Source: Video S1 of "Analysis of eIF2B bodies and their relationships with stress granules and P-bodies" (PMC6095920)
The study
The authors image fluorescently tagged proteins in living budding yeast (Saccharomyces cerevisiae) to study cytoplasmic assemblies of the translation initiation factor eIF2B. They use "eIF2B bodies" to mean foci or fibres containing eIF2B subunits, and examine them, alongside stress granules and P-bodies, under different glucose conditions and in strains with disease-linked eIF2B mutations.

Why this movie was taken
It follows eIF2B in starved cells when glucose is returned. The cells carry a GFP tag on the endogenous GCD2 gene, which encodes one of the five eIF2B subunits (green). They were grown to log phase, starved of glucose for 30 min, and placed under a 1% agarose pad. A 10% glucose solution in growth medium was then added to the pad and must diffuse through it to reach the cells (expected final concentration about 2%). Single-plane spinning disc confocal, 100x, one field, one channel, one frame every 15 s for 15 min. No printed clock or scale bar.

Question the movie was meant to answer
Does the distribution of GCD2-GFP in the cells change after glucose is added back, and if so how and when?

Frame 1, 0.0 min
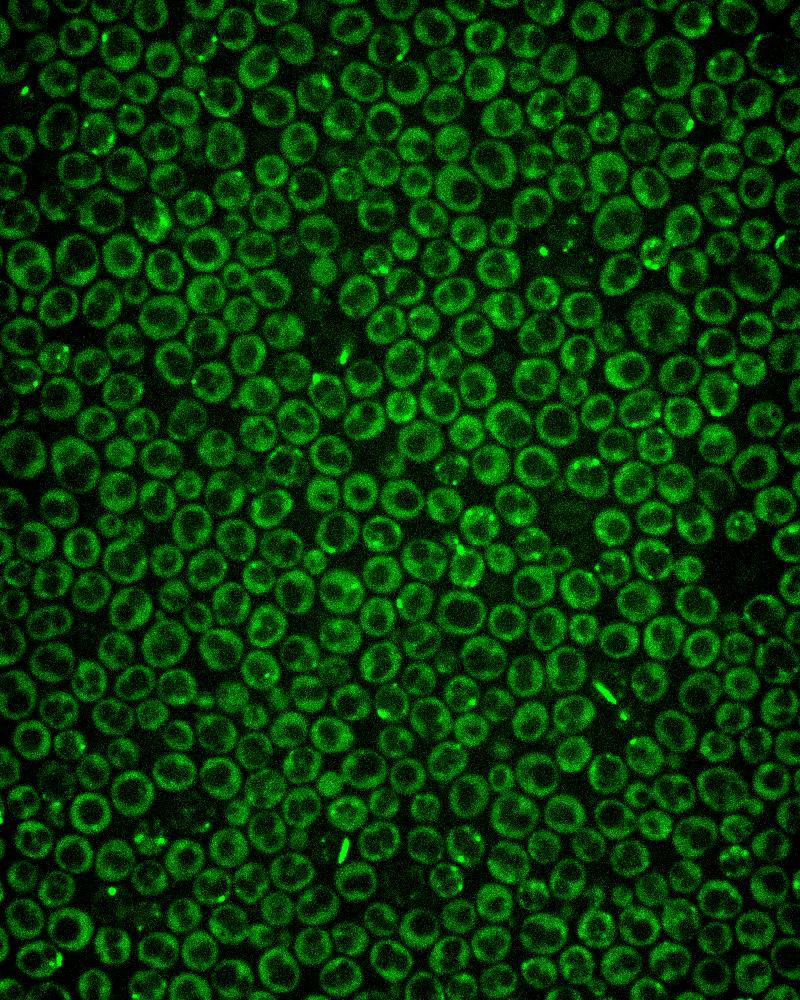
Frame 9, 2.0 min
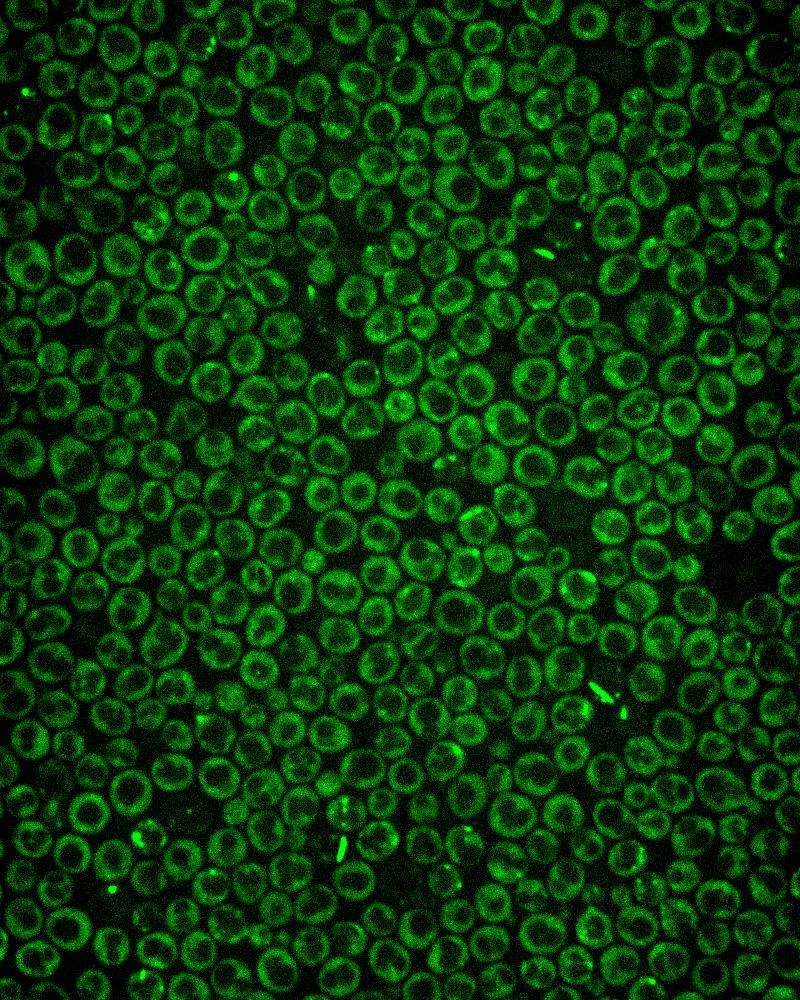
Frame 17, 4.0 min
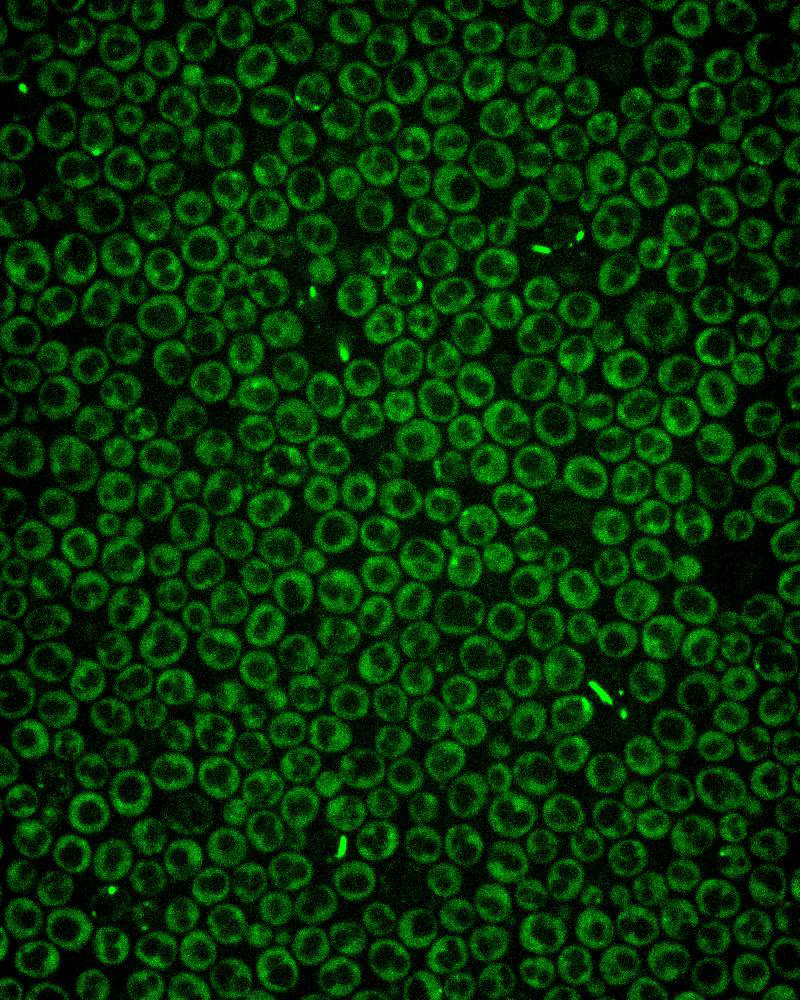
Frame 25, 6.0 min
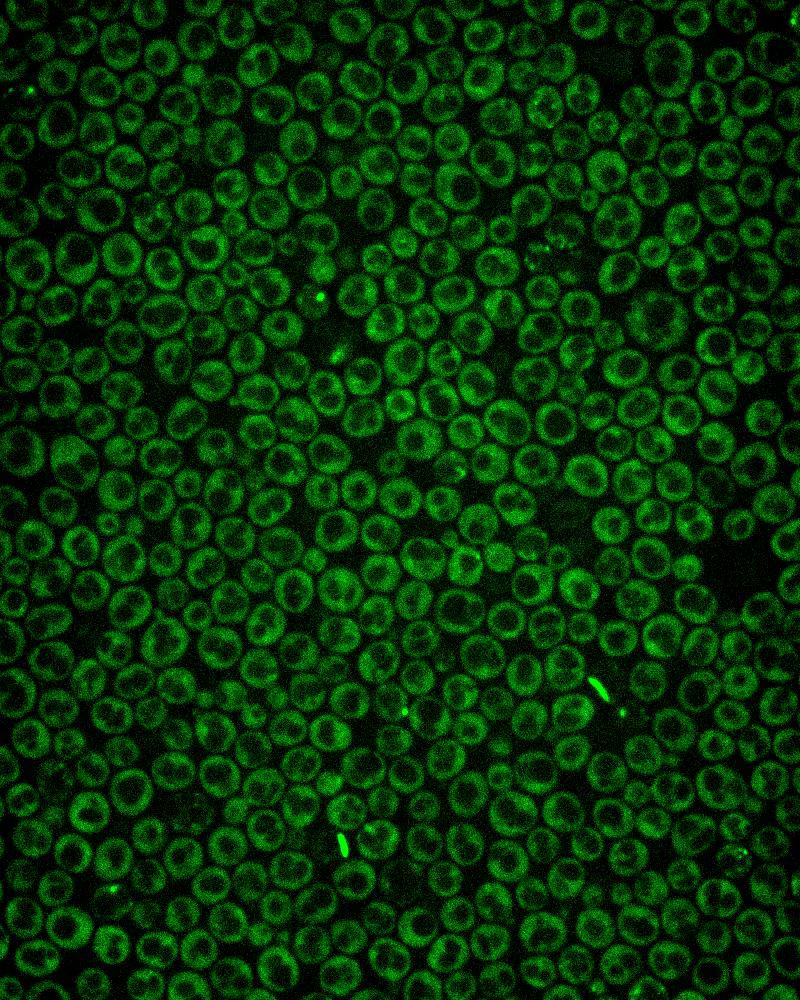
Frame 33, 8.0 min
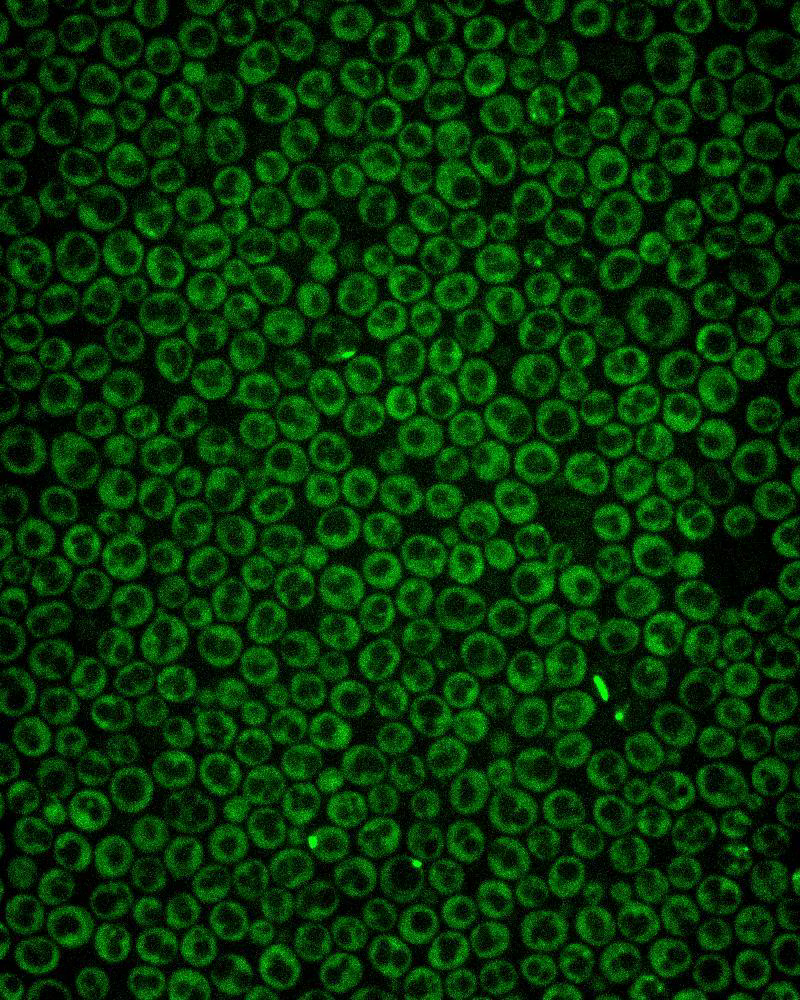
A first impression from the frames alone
A rod takes up most of a cell's diffuse Gcd2, and one cell ends brighter than its neighbours after the rod dissolves. Seen: rod cells start at about 0.2 to 0.5 of the typical cytoplasmic level (notes). They fill as each rod goes, reaching about 0.6 to 1.5 of it, while adjacent cells change much less. The lower-left rod cell ends visibly brighter than its neighbours and stays so. Inference: simple return of a normal pool predicts about 1.0. An overshoot suggests that some rod formers carried more Gcd2 per cytosolic volume, so concentration may help set which cells form rods. The background does not say that a single fibre can nearly empty the cytosol. Alternatives are a smaller vacuole, a different cell height in the plane, or pH recovery brightening GFP.

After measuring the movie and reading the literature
Large eIF2B rods empty, then refill, the cell
In starved yeast, the few cells with a large eIF2B rod have little of the protein left elsewhere, and they refill when glucose melts the rod, usually to an ordinary level; one rod cell ended clearly brighter than its neighbours, which does not make a rule.

Can one eIF2B rod hold most of a cell's Gcd2, and do such cells end with more diffuse Gcd2 than normal? The limit comes first: only large rods go with a nearly empty cytosol, and overshoot was clear in one of six cells.

The depletion is real. Six cells in or beside the named places start at 0.25 to 0.50 of the typical diffuse level, then refill while their neighbours change by 8% or less. These cells were picked partly because they were dim, so I re-selected by in-plane body size alone. All five cells with the largest bodies (three here, two in Video S2, where Gcd1 is tagged) start below 0.6, and their diffuse signal rises as the body shrinks. Cells with smaller bodies rarely do: 4 of 43.

The source's own Figure 2a supplies a useful control. By eye, two rod cells are nearly dark for GCD2-GFP yet keep a diffuse second protein, PUB1-mCherry. Focus or a large vacuole does not explain that. pH is a weak rival: 16 body-free cells in Video S2 had a 2.8-fold rise in the pH sensor while green changed 0.92-fold. Return of protein from rod to cytosol is therefore the best reading. The exact fraction is untested, because rods are saturated and one plane was recorded; one of the six shows its body only when it moves into the plane.

The overshoot is one cell. The lower-left rod cell reaches about 1.4 of typical, with only 1 of 270 cells brighter at frames 45-50. By the end it is at 1.25, with 15 brighter. The other five end between 0.75 and 1.06. The group of six does not differ from the reference (p = 0.21 and 0.39), although six is few. One further initially dim cell passes through 1.19 and ends at 1.06.

Across all bodies, the concentration idea gets mixed results. Selecting by absolute brightness favours it in both movies, but that choice favours bright, well-focused cells. Selecting by contrast within each cell supports it in Video S2 (1.05 versus 0.95, p = 0.03) and slightly opposes it in S1 (0.98 versus 1.00, p = 0.014). Body-forming cells also show a larger pH-sensor rise, so acidity competes as a cause. Levels before starvation would decide, and are not recorded.

The source paper pictures depleted rod cells (Figs 2a, S5) and one refilling (Fig S2b) without describing or measuring it in what I read. Nüske and colleagues state that eIF2B filaments comprise most of the initially diffuse protein and dissolve in under ten minutes. This is a clear single-cell view of known biology; the overshoot is an unexplained single case.

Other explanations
1. pH recovery brightens GFP. Against: 16 body-free S2 cells had a 2.8-fold median pHuji rise with green 0.92-fold. For: 36 body cells rose 4.7-fold in red and 1.24-fold in green; folds correlate, rho 0.71, n = 85. A minor part is possible; about 5% as main cause.
2. Focus or tilt. For: B's body enters the plane late, cells move, focus dips near frames 15-17. Against: sharp rods beside dark cytosol (A, C), flat neighbours, PUB1-mCherry in Fig 2a. About 5% as main cause; may shape final levels.
3. Higher Gcd2 concentration predisposes to bodies. For: absolute-brightness selection, end 1.05 vs 0.94 (S1), 1.07 vs 0.91 (S2); contrast selection in S2, 1.05 vs 0.95, p = 0.03. Against: contrast selection in S1 reverses it, 0.98 vs 1.00, p = 0.014; absolute selection favours bright, focused cells; 5 of 6 named-place cells end at 1.06 or below. About 20%.
4. Smaller vacuole or volume in A: untestable here; about 35% as contributor to A.

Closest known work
Nearest: PMC7358136 (Nüske 2020, passages opened). Same: eIF2B filaments 'comprise most of the initially diffuse protein', dissolve in under 10 min, leave a residual diffuse signal, and amounts differ among cells, with pH suggested as reason. Differs: Gcn3-sfGFP, mainly energy depletion; no per-cell refill trace found in the passages. Left as new: only the per-cell traces, the dependence on body size, and the test against overshoot.
PMC4011332 (Petrovska 2014, passages opened): Gln1 signal split into diffuse and filament fractions; other protein.
PMC7948505 (passages opened): eIF2B bodies scored by category in Gcn3 mutants; no depletion trace found.
PMC6095920 (source, opened): pictures the depletion.
PMC8641951 (abstract only): pH-sensitive CTP synthase filaments.

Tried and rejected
Two segmentations failed or merged A and D with neighbours; redone with checked circles. Mass balance rejected: saturated rods, one plane. Body brightness against final level and absolute-threshold groups are confounded by brightness and focus; bracketed by contrast selection. The first six cells were picked partly because they were dim, so cells were re-selected by body size alone; that narrowed the claim to large rods. Automatic list in a check also holds dim cells that refill little (S1 label 386: 0.51 to 0.68) or not at all (label 212: 0.65 to 0.51), so low signal alone is not depletion.

